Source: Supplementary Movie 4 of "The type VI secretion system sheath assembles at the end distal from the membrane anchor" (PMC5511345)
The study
The authors treat Vibrio cholerae with ampicillin, which turns the rods into large, round, non-dividing cells (spheroplasts), and use them to study the T6SS, a machine with a contractile sheath that delivers proteins into neighbouring cells.

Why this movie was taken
It is part of testing T6SS function in spheroplasts. Two strains are mixed on an agarose pad, 1 recipient to 4 donors. Recipients lack VgrG2, a T6SS tip protein, and carry the sheath subunit VipA tagged with msfGFP (green). Donors have an intact T6SS and carry ClpV-mCherry2 (red), the ATPase that disassembles sheaths. Left panel: merge of bright-field, red and green; right panel: VipA (green channel) alone in grey. Five separate series play one after another (number at top right of the merge); each lasts 5 min at 10 s per frame, and the clock restarts each time. Each field is 10 x 10 µm.

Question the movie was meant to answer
What does the VipA signal in the recipient cells do over 5 min beside donor cells, and does its distribution change?

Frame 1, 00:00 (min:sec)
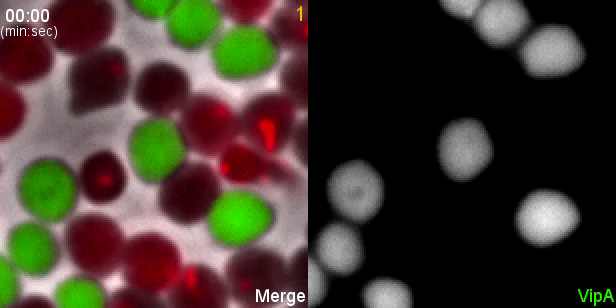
The type VI secretion system works like a membrane-anchored spring-loaded spear. A baseplate carrying a VgrG/PAAR tip seeds an inner Hcp tube, and a VipA/VipB sheath polymerises around it across the cytoplasm. The sheath then contracts, driving tip and tube into a neighbour, and ClpV unfolds the spent sheath so its subunits can be reused. Recipients make VipA-msfGFP but lack VgrG2, so they should be unable to start a sheath on their own. Work in rod-shaped V. cholerae has shown that tip and tube proteins injected by a neighbour can be reused for assembly. The likely test here is whether donors can restore assembly in recipient spheroplasts, which requires delivery into the cytosol.

At the start, the recipients hold VipA as an unassembled cytosolic pool: the signal fills each rounded cell smoothly, with no rod or bright focus. Brightness differs between cells, probably through expression level or cell thickness, and one recipient has a small dim centre, perhaps a region that excludes cytosol. Several donors concentrate ClpV in foci or elongated patches, consistent with ClpV on contracted sheaths, so they are probably firing. The central recipient presses against two donors, giving it the contact that injection needs, but a still frame cannot show whether it has been hit.

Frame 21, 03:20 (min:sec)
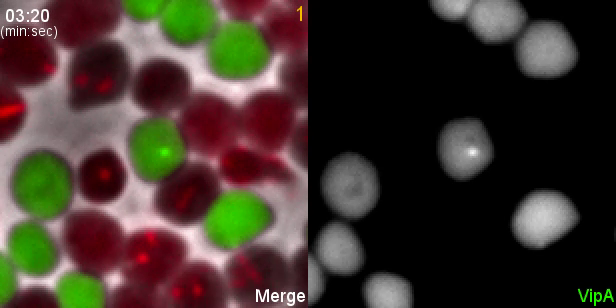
The central recipient has gone from being unable to build sheaths to building and firing them, the result expected if donors delivered VgrG2 into its cytosol, where it can nucleate a new machine. VipA is still smooth at 00:30. At 00:40 two sheaths begin together, one at the membrane beside the upper donor and one near the lower donor, and by 01:10 both cross the cell. One is short and bright by 01:30, as after contraction, and gone by 02:00. The other contracts by 02:10 to about two-thirds of its length, shrinks to a spot at 02:40 and is gone by 02:50, so each spent sheath is cleared in 30-40 s.

A separate VipA focus appears beside the second rod by 02:20, before that rod is dismantled, and keeps its place and brightness through 03:20. It is not the rod's remnant; it could be a third sheath seen end-on or an aggregate.

Both touching donors show ClpV structures shortly before assembly, the lower at 00:20 and the upper at 00:20 and 00:30. Each is a plausible but unproven source, and the upper one fires so often that its timing is weak evidence. Two sheaths probably required more than one delivered tip complex. Every other recipient keeps diffuse VipA, including one touching a donor, so contact alone is not enough.

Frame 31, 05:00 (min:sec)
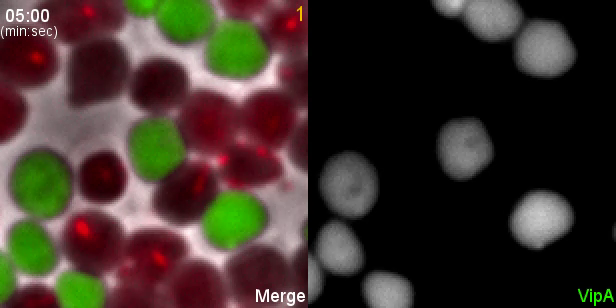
The central recipient returns its last visible sheath material to the soluble pool and starts no clear new sheath, so its assembly so far is a short burst. The VipA focus keeps an even brightness in one place through 04:10, then shifts slightly and brightens at 04:20, dims at 04:30 and is gone by 04:40, leaving VipA diffuse at 05:00. A steady hold, a sudden brightening and then loss within about 20 s is the same sequence as the contraction and clearing of the first two sheaths. The focus was therefore probably a third sheath, seen nearly end-on, that waited about two minutes before contracting and being taken apart by the recipient's own, unlabelled ClpV. An aggregate would not be expected to vanish this quickly, though a structure leaving the focal plane cannot be excluded.

The soluble VipA remains, so the limiting part is probably the tip: firing would expel borrowed VgrG2, which the cell cannot replace. Donors keep cycling. The one at the recipient's upper side shows separate ClpV structures in different places at 03:50, 04:10, 04:30 and 04:50, yet no new recipient sheath follows. Firing next door therefore does not guarantee productive delivery. Other recipients remain diffuse.

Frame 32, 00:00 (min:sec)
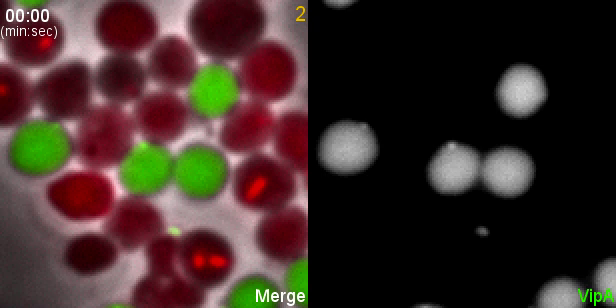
This is a new field with different cells, so nothing carries over from the central recipient of the first series. These recipients again start with VipA mostly soluble, filling each spheroplast smoothly with no sheath spanning the cell, as expected without their own VgrG2.

In the touching pair, one recipient already has a small VipA spot at its edge, where it meets donors. It could be a sheath just starting on a delivered tip, or the remains of one that fired before recording. It bulges slightly past the cell outline, though, so a membrane bleb or a VipA aggregate is equally possible. The recipient at the far side has a fainter spot, and a small VipA-positive particle lies outside the pair, perhaps shed cell material. Growth into a rod would support assembly.

Donors look active: one carries a rod-like ClpV structure and another two compact ones, consistent with contracted sheaths being taken apart.

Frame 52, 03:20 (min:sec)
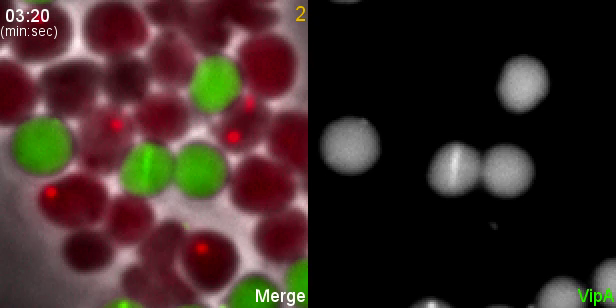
One recipient of the touching pair has now built a sheath, a second case of assembly in a cell that lacks its own VgrG2. VipA is still without a rod at 02:20. At 02:30 a short sheath appears at the membrane facing the donors, and over the next 30-50 s it lengthens inward almost to the opposite side. This fits polymerisation from a membrane-anchored baseplate, with soluble VipA adding at the far end, and is close to the 20-30 s known for assembly in V. cholerae (PMC4632598). It has not visibly contracted.

The edge spot fades over the first two minutes instead of growing, so it was probably not this sheath starting, although the sheath arises close to it.

Two donors touch this side. One shows ClpV structures repeatedly from 00:20; the other shows none until 02:20, just before the sheath appears. Either is a plausible source of VgrG2, and the second has the closer timing. The partner recipient stays diffuse, as do the other recipients fully in view. One cut off by the field edge brightens a VipA focus until about 01:50 and then loses much of it, possibly another assembly.

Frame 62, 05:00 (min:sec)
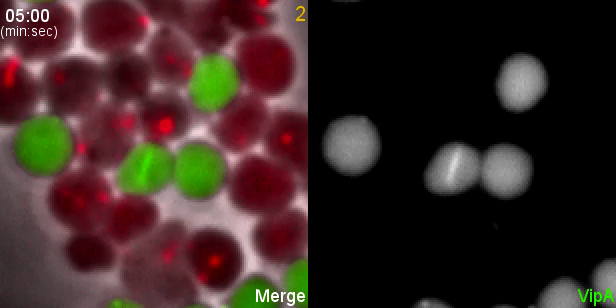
The recipient has kept its rebuilt machine assembled and apparently loaded: one thin sheath still spans most of the cell at 05:00, neither shorter nor thicker, and only slightly tilted as the cell becomes more angular. Elongation seems finished by about 03:20, probably because the far end reached the opposite membrane. In other V. cholerae cells TagA stops growth there and sheaths can stay extended for up to 220 s (PMC6745524), and ClpV acts on contracted sheaths (PMC4632598), so an extended one escapes disassembly. Unlike the first series, firing is never seen here.

Donors keep cycling much faster. The one at this recipient's upper side shows ClpV structures at 03:50, 04:10 and 05:00, yet no second sheath appears. The donor beside the partner recipient forms a bright ClpV rod at 04:10 that is gone by 04:30, and the partner stays diffuse. Productive delivery therefore seems rare, or these shots were aimed elsewhere. The VipA focus in the cut-off recipient fades, possibly through disassembly or movement out of view.

At the field's lower edge, donor cells lose density and spread into one large pale body by 04:00, which still holds a faint ClpV clump; their envelopes have probably failed, perhaps under ampicillin.

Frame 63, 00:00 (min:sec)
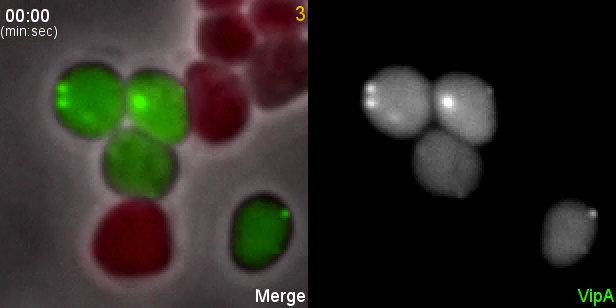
This third field again has different cells, and here VipA foci alone cannot be read as rebuilt machines. Most VipA is still soluble in all four recipients, and none contains an extended sheath.

The isolated recipient carries a spot at its edge with no donor touching it, and the outermost cell of the recipient trio has two edge foci on its free side, away from any visible donor. Such spots are probably VipA aggregates or membrane-associated clusters, though remnants of an earlier assembly, made before the cells settled here, remain possible. This strengthens the caution about the edge spot in the second series.

The recipient pressed against a donor is the best candidate for assembly. Its large, bright focus lies inside the cell, on the side away from that donor, and could be a contracted sheath, one seen end-on, or an aggregate. A sheath should change or disassemble, whereas an aggregate should persist. The third recipient touches another donor but stays nearly smooth. ClpV is diffuse in the donors, so none is visibly dismantling a sheath now.

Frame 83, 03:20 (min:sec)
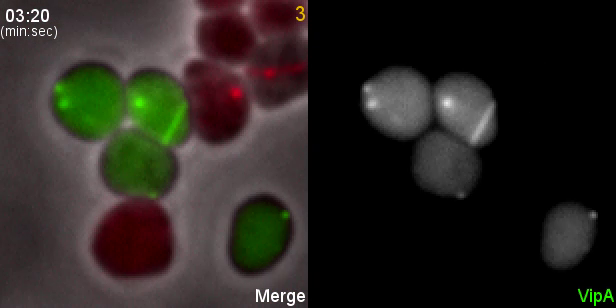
The recipient pressed against a donor has become a third case of restored assembly, but its sheath is a new structure, separate from its bright focus. VipA shows no rod at 01:10. At 01:20 a short sheath starts at the membrane facing the third recipient; by 01:40 it has grown straight across the corner to the donor-facing membrane. The baseplate should therefore lie on the sibling side, so the machine points at a sibling and did not start on the membrane the donor touches. It built to full span within about 30 s, then held its length through 03:20, so it has probably stayed extended and unfired, as in the second series.

The adjoining donor shows ClpV foci repeatedly from 00:20 to 01:10, just before assembly, making it a plausible VgrG2 source. The lower donor also forms foci repeatedly, yet the recipient touching it builds no sheath, so firing again does not ensure productive delivery.

The earlier "best candidate" focus barely moves or changes while the sheath forms elsewhere, so it now looks more like an aggregate. The persistent edge spots, including the isolated recipient's, fit the same reading.

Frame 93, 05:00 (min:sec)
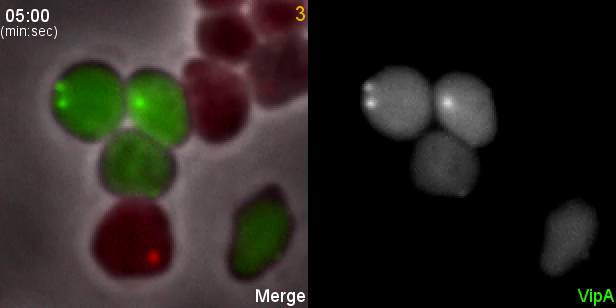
The recipient touching the donor now completes the cycle: its rebuilt machine fires and is recycled, so the borrowed VgrG2 probably supports a working weapon as well as assembly. The sheath spans the cell through 03:30. By 03:40 it is about two-thirds as long, brighter and swung to a new angle; it shortens further at 03:50, is a spot at 04:00 and is gone by 04:10. This fits contraction, then disassembly by the recipient's own ClpV within about 30 s, although the shot itself is not visible.

The contracted rod lies free of the sibling-facing membrane where it began and touches the donor-facing one. In V. cholerae contraction normally runs toward the start site (PMC6450956), so the spent sheath probably came loose and swung; its position does not mean that it fired at the donor.

No second sheath follows, though the adjoining donor shows ClpV structures from 03:50 to 04:30, again suggesting that tip supply is limiting. The large focus outlasts this disassembly, strengthening the aggregate reading.

The isolated recipient's edge spot, steady until about 03:20, fades by 05:00 while that cell deforms and its VipA-filled cytoplasm retracts from one end, possibly from envelope damage.

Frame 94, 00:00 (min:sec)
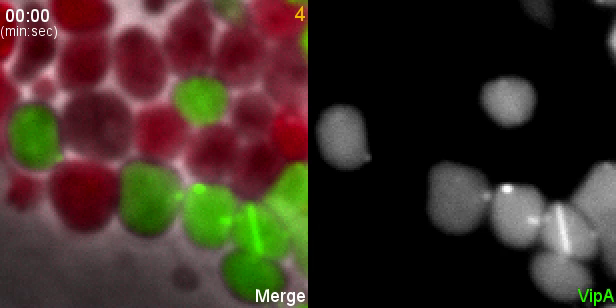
In this fourth field, with new cells, one recipient has already rebuilt the machine: a straight VipA sheath spans it almost membrane to membrane. Since this cell lacks its own VgrG2, a donor probably delivered the tip before recording began, and donors lie close to the sheath's upper end. Its length and thin, even shape suggest that it is extended and has not fired. The other end abuts a sibling recipient, but one frame cannot show which end holds the baseplate, so the target is unknown.

The neighbouring recipient has a very bright VipA focus at its donor-side edge and a weaker one facing the sheath-bearing cell; these could be contracted sheaths, sheaths seen end-on or aggregates. Small edge spots on two other recipients are equally ambiguous. The recipient surrounded by donors keeps VipA smooth despite all that contact, again suggesting that productive delivery is uncommon. ClpV is mostly diffuse in the donors, so little sheath disassembly is evident there now.

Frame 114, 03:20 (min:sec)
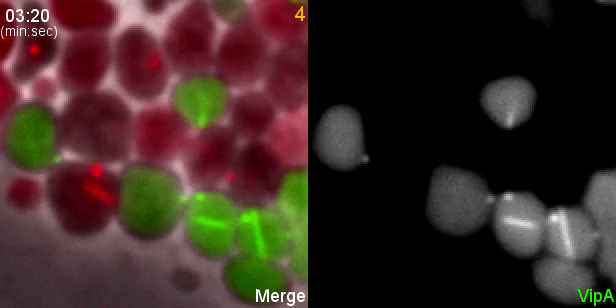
Two more recipients build the machine, and one fires it. In the neighbour of the sheath-bearing cell, the weaker VipA focus was a sheath just starting, not a remnant or aggregate: it is about half-grown at 00:10 and by 00:20 reaches from the sibling-facing membrane across the cell. It stays extended through 03:10, nearly three minutes, but by 03:20 is shorter, brighter and free of both membranes, as expected after contraction.

The growth origin places the baseplate on the sibling side, so the shot probably went toward the sibling. The sibling does gain a bright VipA focus at that facing edge, but it is already there at 03:00, about 20 s before this contraction, so the visible shot did not cause it. It could be a second sheath seen end-on, one just starting, or an aggregate.

The recipient surrounded by donors, smooth until 02:20, has a short sheath at its donor-facing membrane by 02:40, with a faint streak running inward. One adjoining donor shows ClpV structures at 01:00 and again at 02:20-02:30, and another has one at 02:40, so the source is ambiguous. The sibling's original sheath remains extended and unfired.

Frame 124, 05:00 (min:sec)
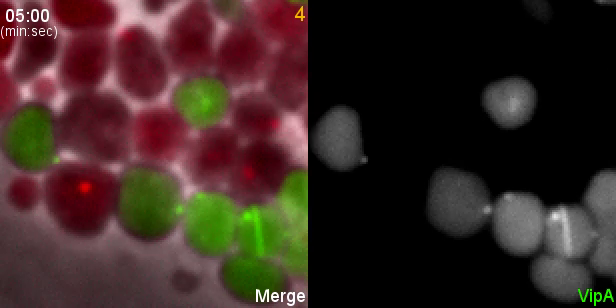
The neighbour completes the cycle: its contracted sheath is about half as long and at a new angle by 03:40, and is gone by 03:50, leaving VipA diffuse. The recipient's own unlabelled ClpV probably took it apart within about 30 s, and no second sheath follows, as expected if the tip was spent.

The sibling's focus stays at the facing edge with unchanged brightness and does not grow into a clear rod, so it is not evidence for tip transfer between siblings. Its long sheath remains extended through 05:00, so this machine waits at least five minutes.

The recipient among donors keeps its sheath at the donor-facing membrane through 04:20 and has lost it by 04:30. No shortened, thickened stage is visible, so it may have fired and been dismantled between frames, or turned out of focus. An adjoining donor then shows a ClpV rod pointing at this cell at 04:40, and by 05:00 a faint VipA focus with a short streak appears inside it. This may be a second assembly from a new tip, possibly seen nearly end-on, but it is too brief to confirm.

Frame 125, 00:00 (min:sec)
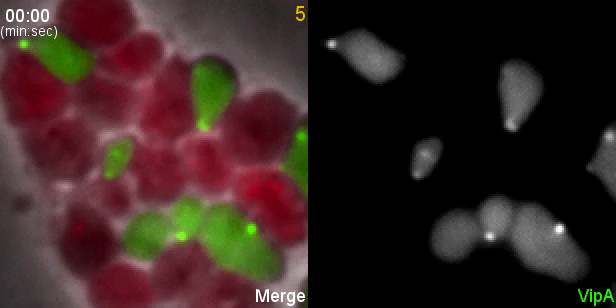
In this fifth field, again with new cells, no recipient holds an extended sheath, and most VipA is still soluble, as expected without their own VgrG2. Nearly every recipient nevertheless carries a compact VipA focus at its edge, several of them at narrow ends. Earlier fields showed that such a spot can be a sheath just starting or material that never grows, so these cannot yet be counted as assembly; aggregates collecting at the cell ends are a plausible alternative.

The large recipient of the touching trio is the one to watch: its very bright focus lies on the membrane facing a donor with strong, patchy ClpV signal. The middle cell's focus also faces a donor, while the third stays smooth.

Several recipients are tapered or shrunken rather than round. Donors may be squeezing them, their conversion to spheroplasts may be incomplete, or earlier attacks may have damaged their envelopes; a single frame cannot separate these.

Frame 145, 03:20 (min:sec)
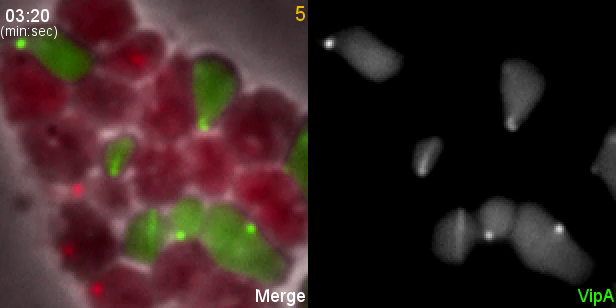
Two recipients build sheaths, and neither is the cell I singled out. The large recipient's very bright VipA focus and its middle neighbour's barely change, fitting aggregates or stalled material. The smooth third cell of the trio instead shows a faint VipA spot at its upper membrane at 01:10, has a short sheath running inward from there at 01:20, and is spanned by about 02:00. It then holds that length through 03:20, as an extended, unfired sheath would. No donor flash clearly marks the source of its VgrG2.

The small recipient among donors loses its central VipA patch within the first 10 s, too fast for bleaching, perhaps the end of an earlier disassembly or a structure leaving focus. The focus at its narrow end brightens at 00:30, becomes a short sheath at 00:40 and spans the cell by about 01:00, so this was probably its starting point. A ClpV structure just beside it at 00:20-00:40 makes the adjoining donor a plausible tip source. From 02:10 its VipA is concentrated toward the narrow end with a fainter streak beyond, possibly contraction or tilt; with no clear shortening or release, firing is unproven.

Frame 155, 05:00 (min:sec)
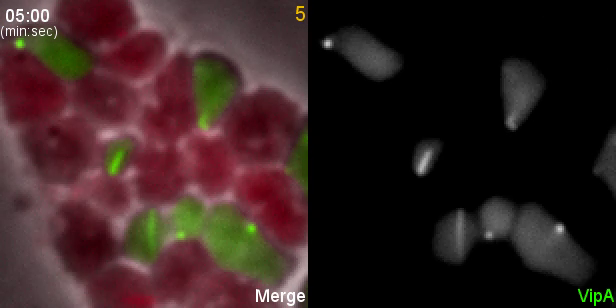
The small recipient among donors now fires its rebuilt machine, as far as VipA can show. Through 04:40 its VipA stays concentrated at the narrow end with a faint streak reaching the far end, so that pattern was probably a tilted, still-extended sheath rather than contraction. At 04:50, within one 10 s frame, the streak disappears and the rest becomes a shorter, evenly thick rod, about a third brighter, and it stays so at 05:00. Losing length while gaining brightness in one step is what contraction does, after a wait of nearly four minutes. The recording ends before disassembly could confirm it, and a sheath tilting into the focal plane is a less likely alternative.

The trio's third cell keeps its sheath spanning the cell for about three minutes, so assembly and firing are again separately controlled. The middle cell's focus dims while the large cell's persists, suggesting slow loss of material or movement out of focus. Donors flash ClpV at several sites without starting another recipient sheath.

Across the five fields, a minority of recipients convert soluble VipA into sheaths, and some complete contraction and recycling. Tip delivery by donors is the likely explanation, though this movie has no recipient-only control and does not show VgrG2 itself.

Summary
V. cholerae recipients hold VipA ready for a sheath but lack the VgrG2 tip needed to start one. A neighbour that injects VgrG2 into their cytosol could supply it. Most VipA is soluble throughout, but eight recipients across five fields carry sheaths. In series 1, two sheaths start at 00:40, contract by 01:30 and 02:10 and are cleared by 02:50; a focus present from 02:20, probably a third sheath seen end-on, vanishes by 04:40. In series 2 a sheath grows from the donor-facing membrane from 02:30 and still spans the cell at 05:00. In series 3 one starts at 01:20, contracts by 03:40 and is gone by 04:10. In series 4 one recipient starts with a sheath and keeps it; its neighbour contracts its own by 03:20 and clears it by 03:50; another assembles at 02:40 and is lost by 04:30. In series 5 two assemble, one by 01:00 and one by 02:00, and the first probably contracts at 04:50. Unlabelled recipient ClpV probably recycles spent sheaths, in about 30-40 s, while donors flash ClpV repeatedly.

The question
VipA's distribution does change: in a minority of recipients it goes from diffuse to a cell-spanning sheath, which then either persists or shortens and disperses. The movie answers this clearly. Diffuse VipA is seen in series 1 at 00:00, extended sheaths in series 2 and 3 at 03:20 and series 4 and 5 at 05:00, and contraction and loss in series 3 between 03:30 and 04:10. Why it changes is only partly answered. Reuse of donor VgrG2 fits recipients that cannot start sheaths alone, and implies delivery into the cytosol, but VgrG2 is unlabelled and there is no recipient-only or T6SS-inactive donor control. Static foci should not be counted as assembly.

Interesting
First, rebuilt sheaths wait very different times before contracting: about 20 s and one minute in series 1, two in series 3, three in series 4, probably four in series 5, and beyond the recording in others, one for at least five minutes. In other V. cholerae cells TagA holds extended sheaths for 50 s on average and up to 220 s (PMC6745524), and in the companion movie of VgrG2-positive spheroplasts one sheath also stays extended for over two minutes. Long waits therefore need not mean that borrowed tips are sluggish; the trigger is unknown.

Second, sheath origins do not simply mark where a donor touches. Sheaths begin near donors in series 1, 2 and one case in series 4, but at sibling-facing membranes in series 3 and for the neighbour in series 4. Delivered tips may diffuse before use. Confidence is low, because donors surround many cells; map sheath origins against donor firing sites, with a labelled baseplate.

Third, compact VipA foci often sit at cell edges, even without donor contact (series 3), and most never grow, yet one in series 4 and probably one in series 5 became sheaths, and the focus in series 1 behaved like a sheath. Most others are probably aggregates, with moderate confidence; recipient-only imaging and baseplate co-labelling would separate these classes.

